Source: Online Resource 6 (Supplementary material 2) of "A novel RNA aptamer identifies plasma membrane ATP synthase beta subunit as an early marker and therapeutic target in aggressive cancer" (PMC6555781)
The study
The authors screened a library of RNA aptamers (short folded RNAs that can bind proteins) on live human prostate cancer cells, comparing LNCaP sublines with high (LN3) and low (Pro5) metastatic potential. They then tested what one selected aptamer, Apt63, does to cells.

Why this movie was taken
It belongs to the real-time culture tests of Apt63. The file has no descriptive caption and the frames do not name the cells or treatment; from the text it is most likely LN3 cells given Apt63, but the condition is inferred. Grey is the transmitted-light view of the cells. Green is SYTOX Green, a nucleic acid dye in the medium that intact cells exclude and that enters through damaged membranes. Single panel, IncuCyte S3 live-cell imager, one image every 5 min after aptamer addition; printed clock (day, h:min) runs from 0:00 to 1:25. Scale bar 200 µm; field 0.85 x 0.63 mm.

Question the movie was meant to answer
Does cell membrane integrity or appearance change after the aptamer is added, and if so, when and in how many cells?

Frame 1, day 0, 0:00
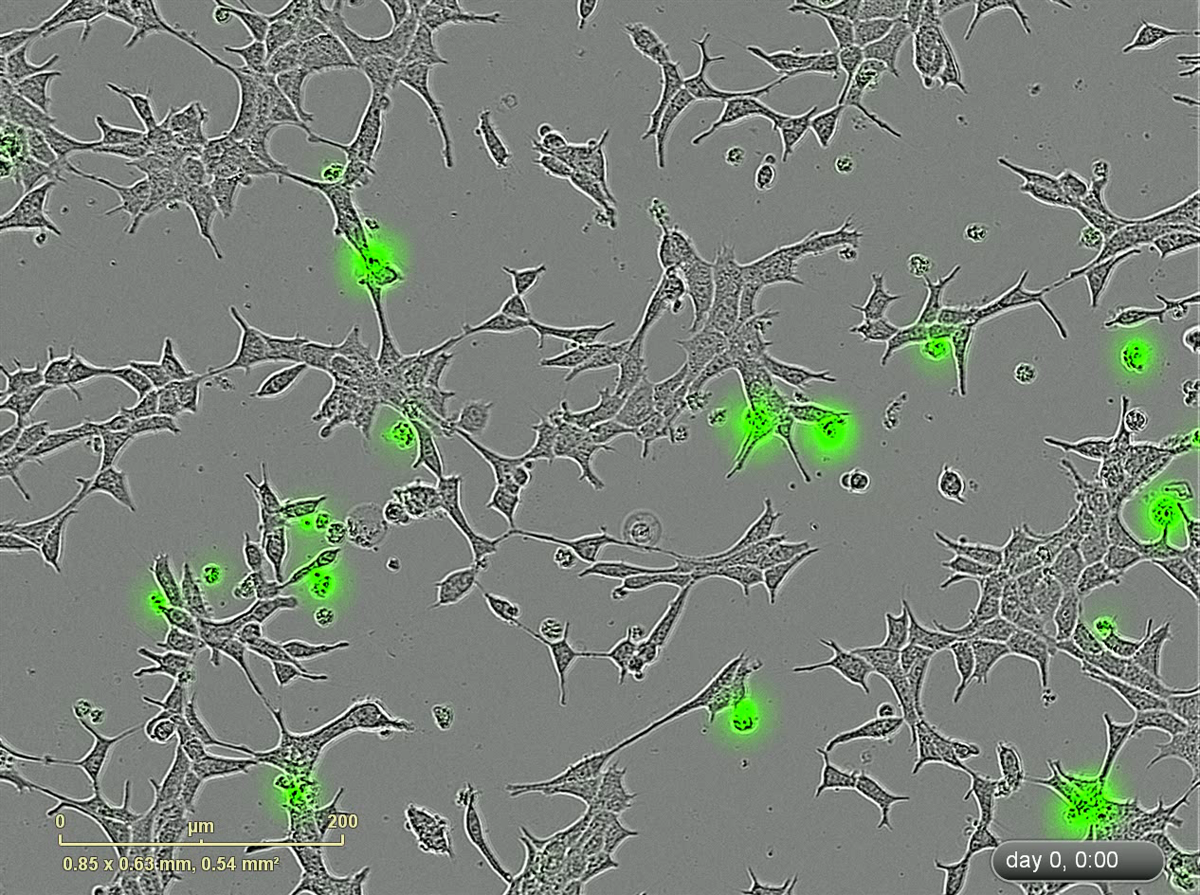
These are most likely LN3 cells, a highly metastatic LNCaP subline, growing attached to plastic as a branching network. The cells hold their shape by gripping the substrate and one another: spindle-shaped and angular cells join into cords and islands, with tapered processes reaching into open ground. Keeping that shape takes an intact plasma membrane, ion pumping and a working cytoskeleton. The membrane also excludes SYTOX Green, which becomes strongly fluorescent only after it enters a damaged cell and binds nucleic acid, so the signal reports lost integrity but not the route to death. The experiment asks whether Apt63, if that is the treatment here, breaks this barrier.

At time zero the barrier is intact in the great majority: the spread cells are flat, textured and free of dye. Roughly twenty spots are SYTOX-positive, many of them shrunken, granular bodies lying on or beside the cords. These are probably cells that died during routine culture, since the first image leaves little time for a treatment effect; their broad halos are out-of-focus light and should not be counted as stained neighbours. A few rounded cells exclude the dye and may be dividing or loosely attached, while two pale, ballooned ones look already injured. This is the baseline against which new entry must be judged.

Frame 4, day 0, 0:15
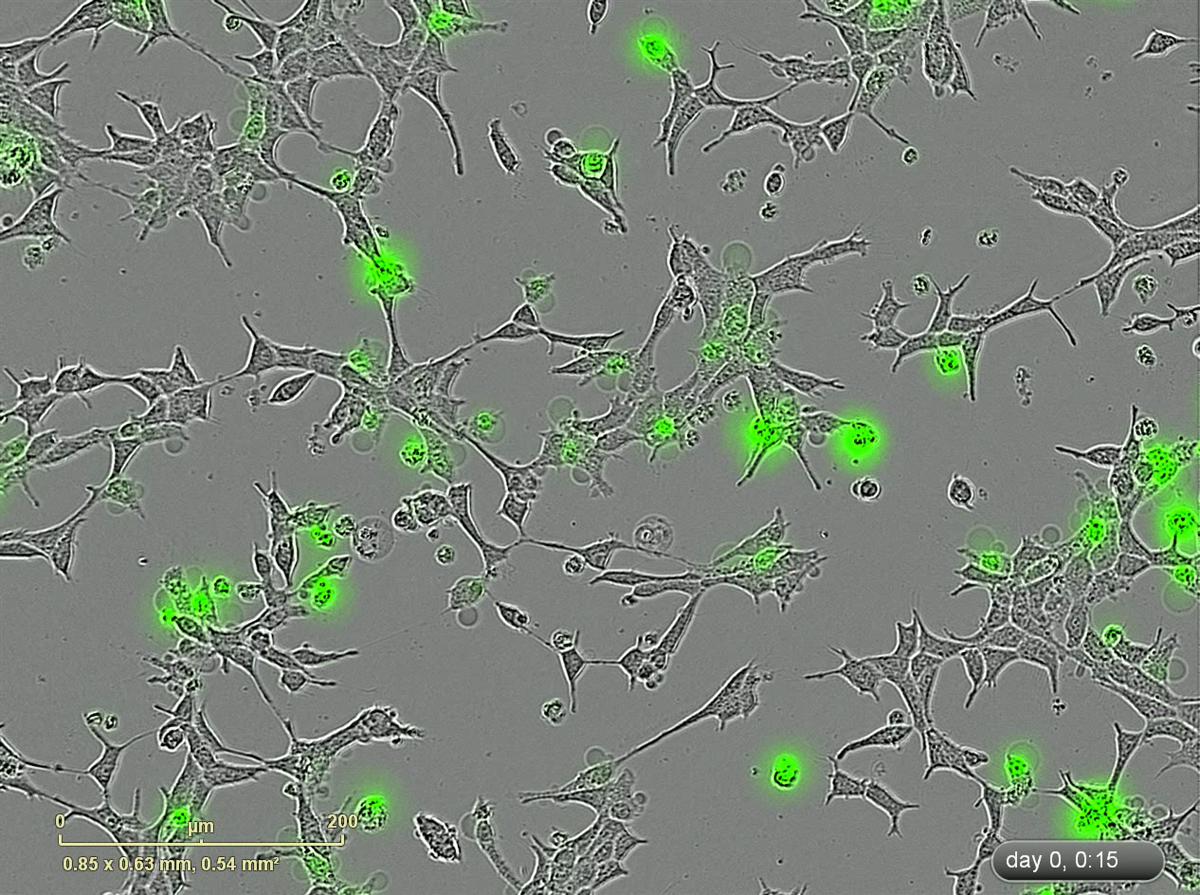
The barrier is now failing in cells that were intact at the start, by swelling and leaking rather than by shrinking. The first clear case is an attached cell at the free end of the chain near the top: unstained at 0:00, it carries two clear blebs and SYTOX over its nucleus by 0:05 and glows strongly by 0:10. Elsewhere at 0:05 only a few cells, mainly in the large right-hand island, bulge or stain faintly. By 0:15 some twenty spread cells in several islands have newly taken up SYTOX, and many have large, smooth, pale blebs. One cell at the right-hand island's edge bulges first, stains faintly by 0:10, then more brightly over its nucleus as dye reaches the DNA.

Such clear blebs probably form where membrane loses its grip on cortical actin and fluid pushes it outward, as when ion and water balance collapses; in oncosis, sodium influx and volume increase precede blebbing and rupture (PMC3513597). The stained cells mostly stay spread and unfragmented, which favours lytic death over classical apoptosis, though the trigger is not shown. Most cells still exclude dye, and affected cells often sit beside unaffected neighbours, so sensitivity or exposure probably varies. The two cells ballooned at time zero remain largely unstained, so swelling alone does not prove leakage.

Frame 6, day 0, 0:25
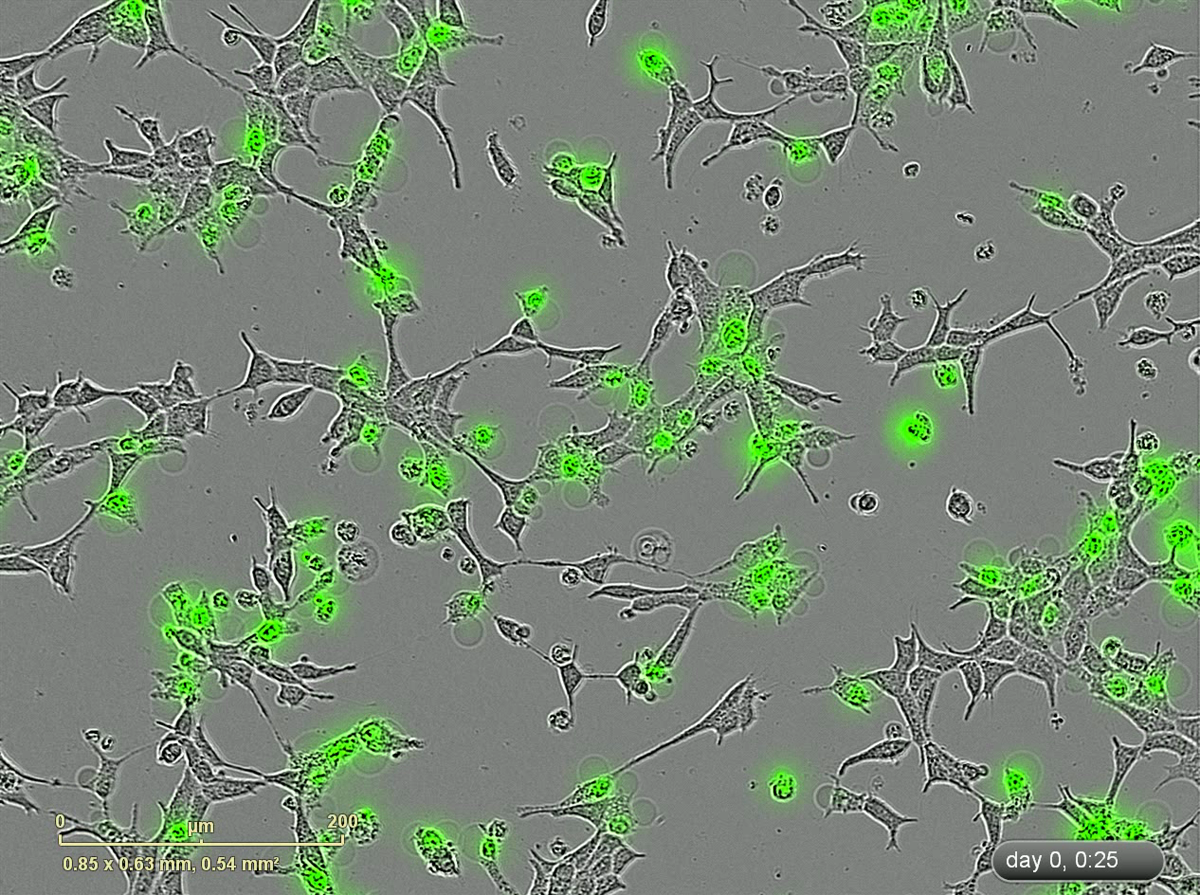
Membrane failure is spreading fast to more cells, and once a cell leaks, its staining builds within minutes. The SYTOX-positive population has roughly doubled since 0:15, with most of the new cells recruited by 0:20, though large stretches of cord still exclude the dye. A spread cell at the tip of the arcade below the large right-hand island is dye-free at 0:15, faint throughout at 0:20 and bright over its nucleus at 0:25, as expected if SYTOX crosses the damaged membrane and accumulates on DNA. It shows no bleb beforehand and only a small one together with the first dye, so visible ballooning is not a necessary first step, at least at 5-min sampling.

Loss is partly clustered: several touching cells in the lower-left cord stain together, as do those in the island at the end of the central lower cord, where blebs multiply. Shared sensitivity, local exposure or signals from injured neighbours could explain this, but the intact cells adjoining the arcade cell argue against immediate spread by contact. Newly stained cells mostly keep their attached outline, still favouring lysis.

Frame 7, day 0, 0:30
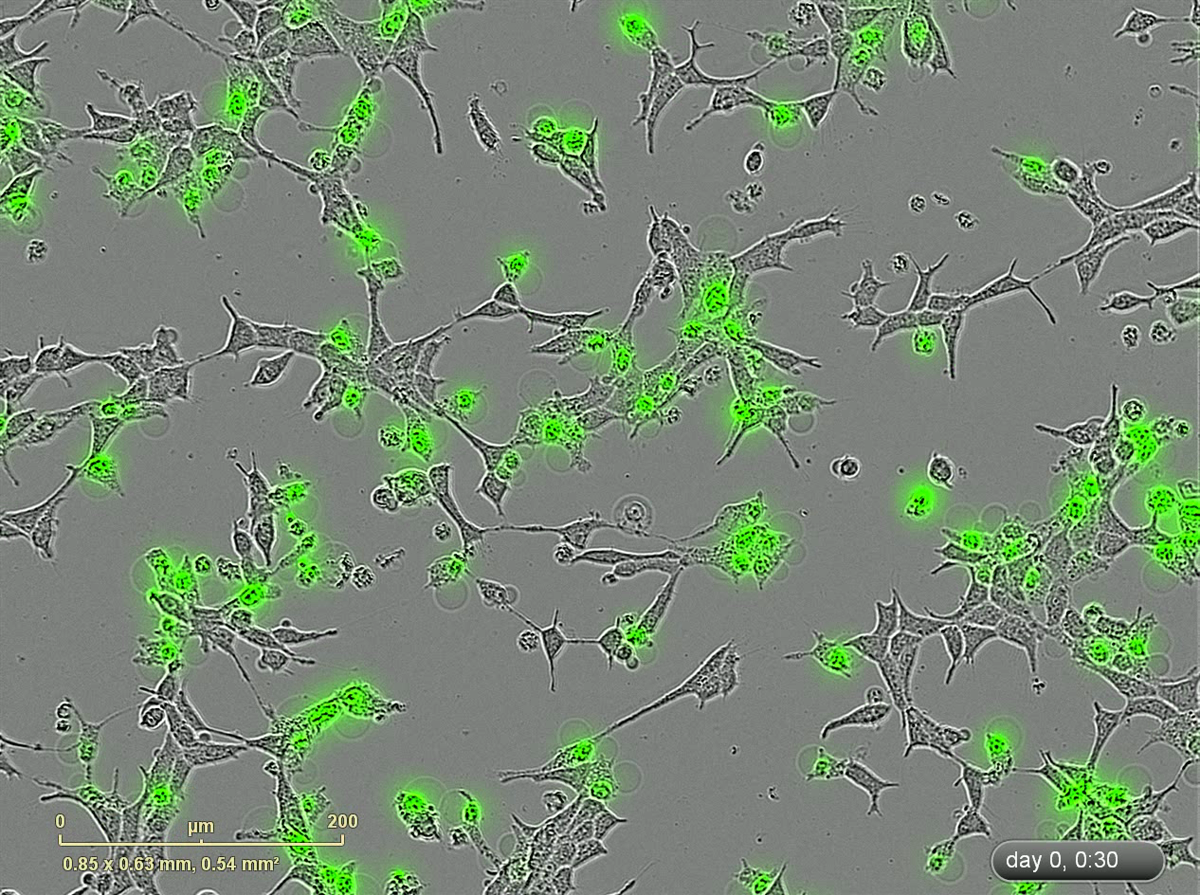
Membrane failure continues cell by cell, with modest recruitment over these five minutes. In the isolated pair below the arcade, one cell had a small bleb without SYTOX at 0:20 and a larger bleb with only a trace of dye at 0:25; its nucleus now stains brightly, while its partner stays dark and smooth. Here, swelling precedes detectable dye entry, whereas the arcade cell showed no bleb before its dye appeared, so both sequences occur. A granular cell in the large right-hand island and another in the lower-left network also begin to stain faintly, probably early influx.

The arcade cell stays bright and attached, and its adjoining neighbours still exclude dye, which argues against rapid spread by contact. Most newly leaky cells keep their adhesions, consistent with lysis before detachment. By contrast, one free SYTOX-positive body has moved relative to the cords and another has left its place, as expected of loose dead cells. The field has shifted, so cells entering at its edge should not be counted as new deaths.

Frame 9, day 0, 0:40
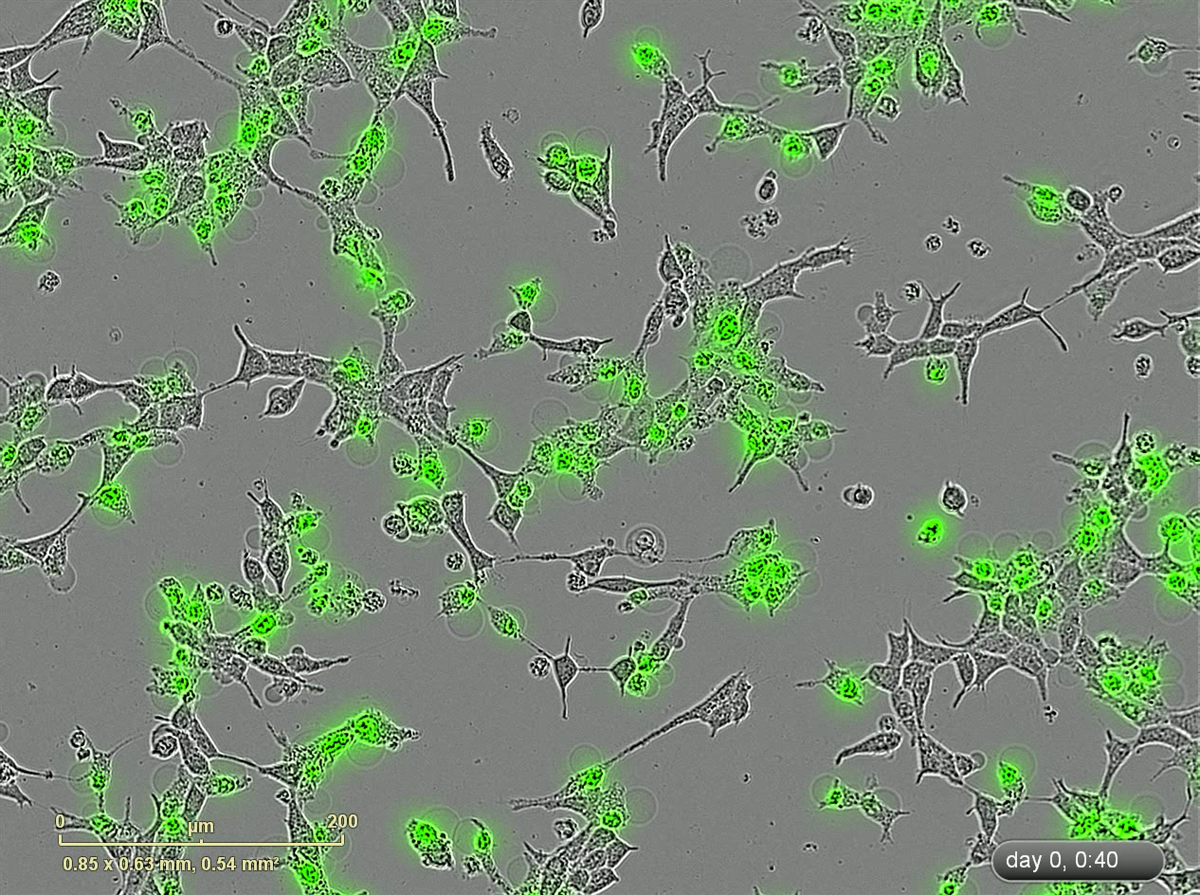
Membrane failure is still recruiting attached cells, and several go through the same steps within about 5 to 20 minutes: swelling or roughening, then dye entry. At the top of the right-hand island, a smooth cell with a side process has a clear bleb but no dye at 0:35; by 0:40 it is granular and faintly stained over its nucleus. Cells in the left-hand cord follow the same order more slowly, one with a small bleb since 0:20 staining clearly only now. The partner in the pair below the arcade, dark at 0:30, coarsens and blebs by 0:35, then takes up nuclear SYTOX.

This coarsening probably reflects cytoplasm and organelles reorganising as volume control and cortical support fail, although these images cannot identify the structures. The partner's late failure could reflect its neighbour's injury or simply a slower independent response. About 15 minutes after the arcade cell brightened, its neighbours still exclude dye, but two have just pulled in their edges and begun to round up. Their membranes are still closed while their hold on the substrate and on each other is giving way, so in these cells retraction precedes leakage.

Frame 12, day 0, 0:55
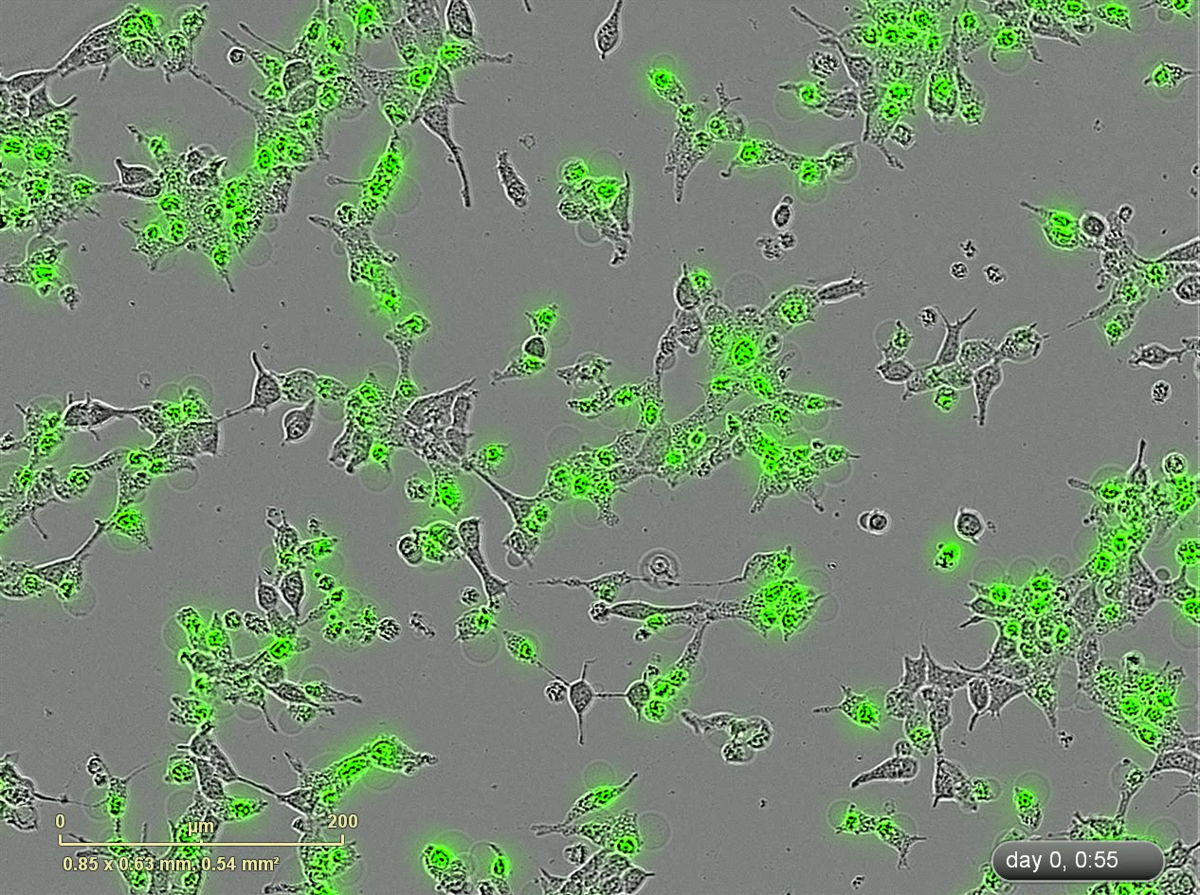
Membrane failure is now reaching cords that had stayed intact, and more cells lose their grip before they leak. The cells on the long tapered process in the lower centre are still spread at 0:45, but the process has already let go of its neighbour; by 0:50 they round up with a curled tail, and by 0:55 they form a blebbed, lobed cluster with only a trace of SYTOX. A spread cell in the right-hand cord likewise keeps its process until 0:50, then is rounded, granular and faintly stained. Such abrupt recoil suggests adhesions failing while the cytoskeleton still holds tension, so lysis before detachment does not fit every cell.

The arcade cell's neighbours are no longer spared: the one that touched it, contracted since 0:40, is fully rounded by 0:50 and granular with faint dye at 0:55, while another that retracted at 0:40 stains progressively from 0:45. This lag of some 20 to 30 minutes fits either slow injury from neighbours or independent responses. Other arcade cells and several free rounded cells still exclude dye, so sensitivity remains uneven.

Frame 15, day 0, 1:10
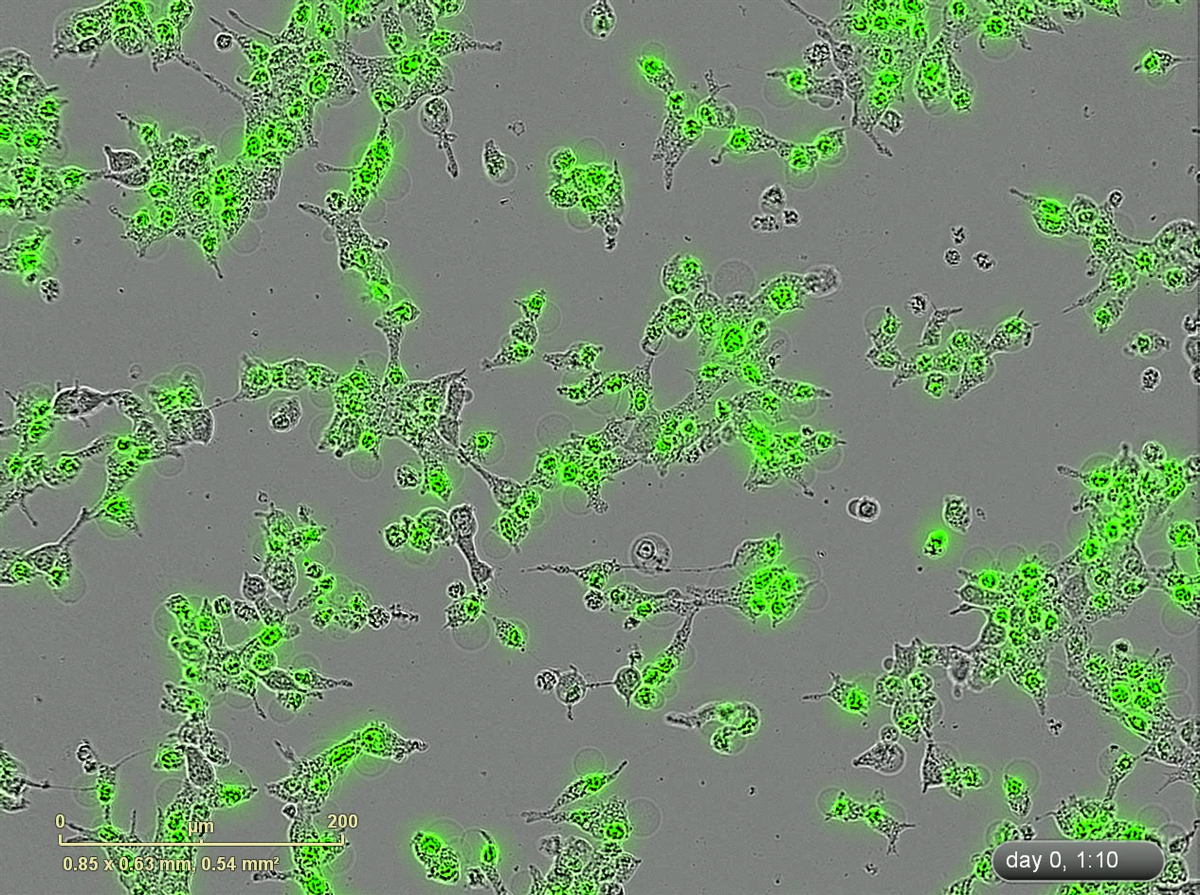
Membrane failure is now close to population-wide: most attached cells have let SYTOX in, and the intact ones are a scattered minority. The sequence is clear in a smooth cell at the end of the left-centre chain. It loses its upright process and swells by 1:00 while still excluding dye, then is granular and staining by 1:05 and brighter over its nucleus by 1:10. It keeps its thin tether to the next cord, so losing a process need not mean full detachment.

The broad cells beside that chain stain without rounding, so retraction remains optional. Arcade cells that had held out collapse into rounded, blebbed clusters, some faintly stained. A long-tailed cell near the top is still spread at 1:00, balloons by 1:05 and shortens its tail by 1:10, when at most a first trace of dye appears over its nucleus; it is probably just starting to leak.

Earlier casualties mostly stay in place without breaking into fragments, still favouring lysis. A few cells in the left-hand cords remain smooth and dye-free, so the delay before failure varies widely, probably with exposure or sensitivity.

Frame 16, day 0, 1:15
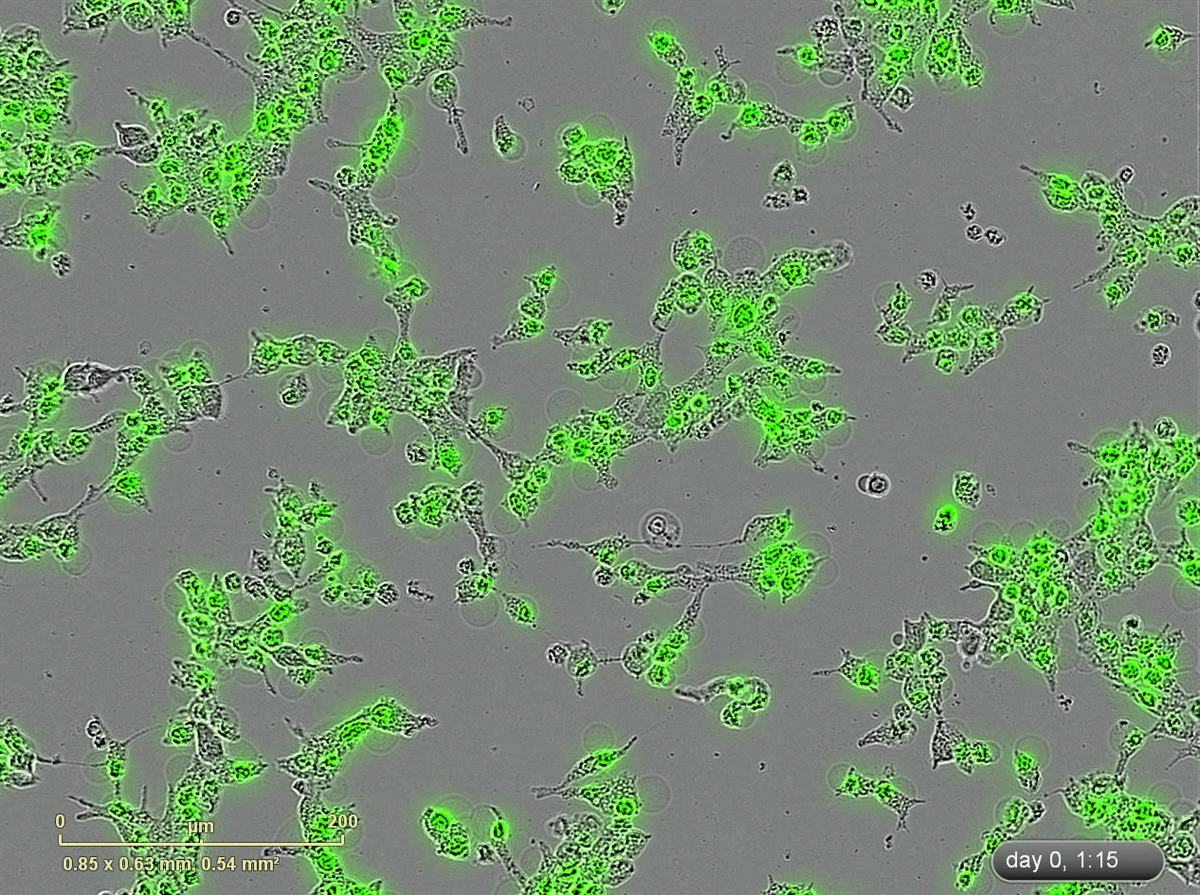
Cells are still being recruited at about the recent pace, and with few intact attached cells left, this interval is using up stragglers rather than opening new regions. Beneath the right-hand island, a teardrop-shaped cell is smooth and carries a clear bleb at 1:10; by 1:15 it has turned granular and narrower, with the bleb less distinct and faint SYTOX. The smooth cell with a process in the small central-left cluster also coarsens. Such abrupt granularity probably marks the collapse of cytoplasmic organisation as volume control fails, close to the moment of dye entry.

The long-tailed cell near the top now stains clearly over its nucleus, about ten minutes after it ballooned, which completes the swelling-then-entry sequence there. A free rounded cell beside the rounded pair has also turned granular and takes up dye, so loss of attachment does not itself protect. A few smooth cells in the left-hand cords and at the right-hand island's edge still exclude dye, as does the pair. Cells that leaked earlier keep their stained nuclei and largely their footprints, with no wave of fragmentation, consistent with lysis.

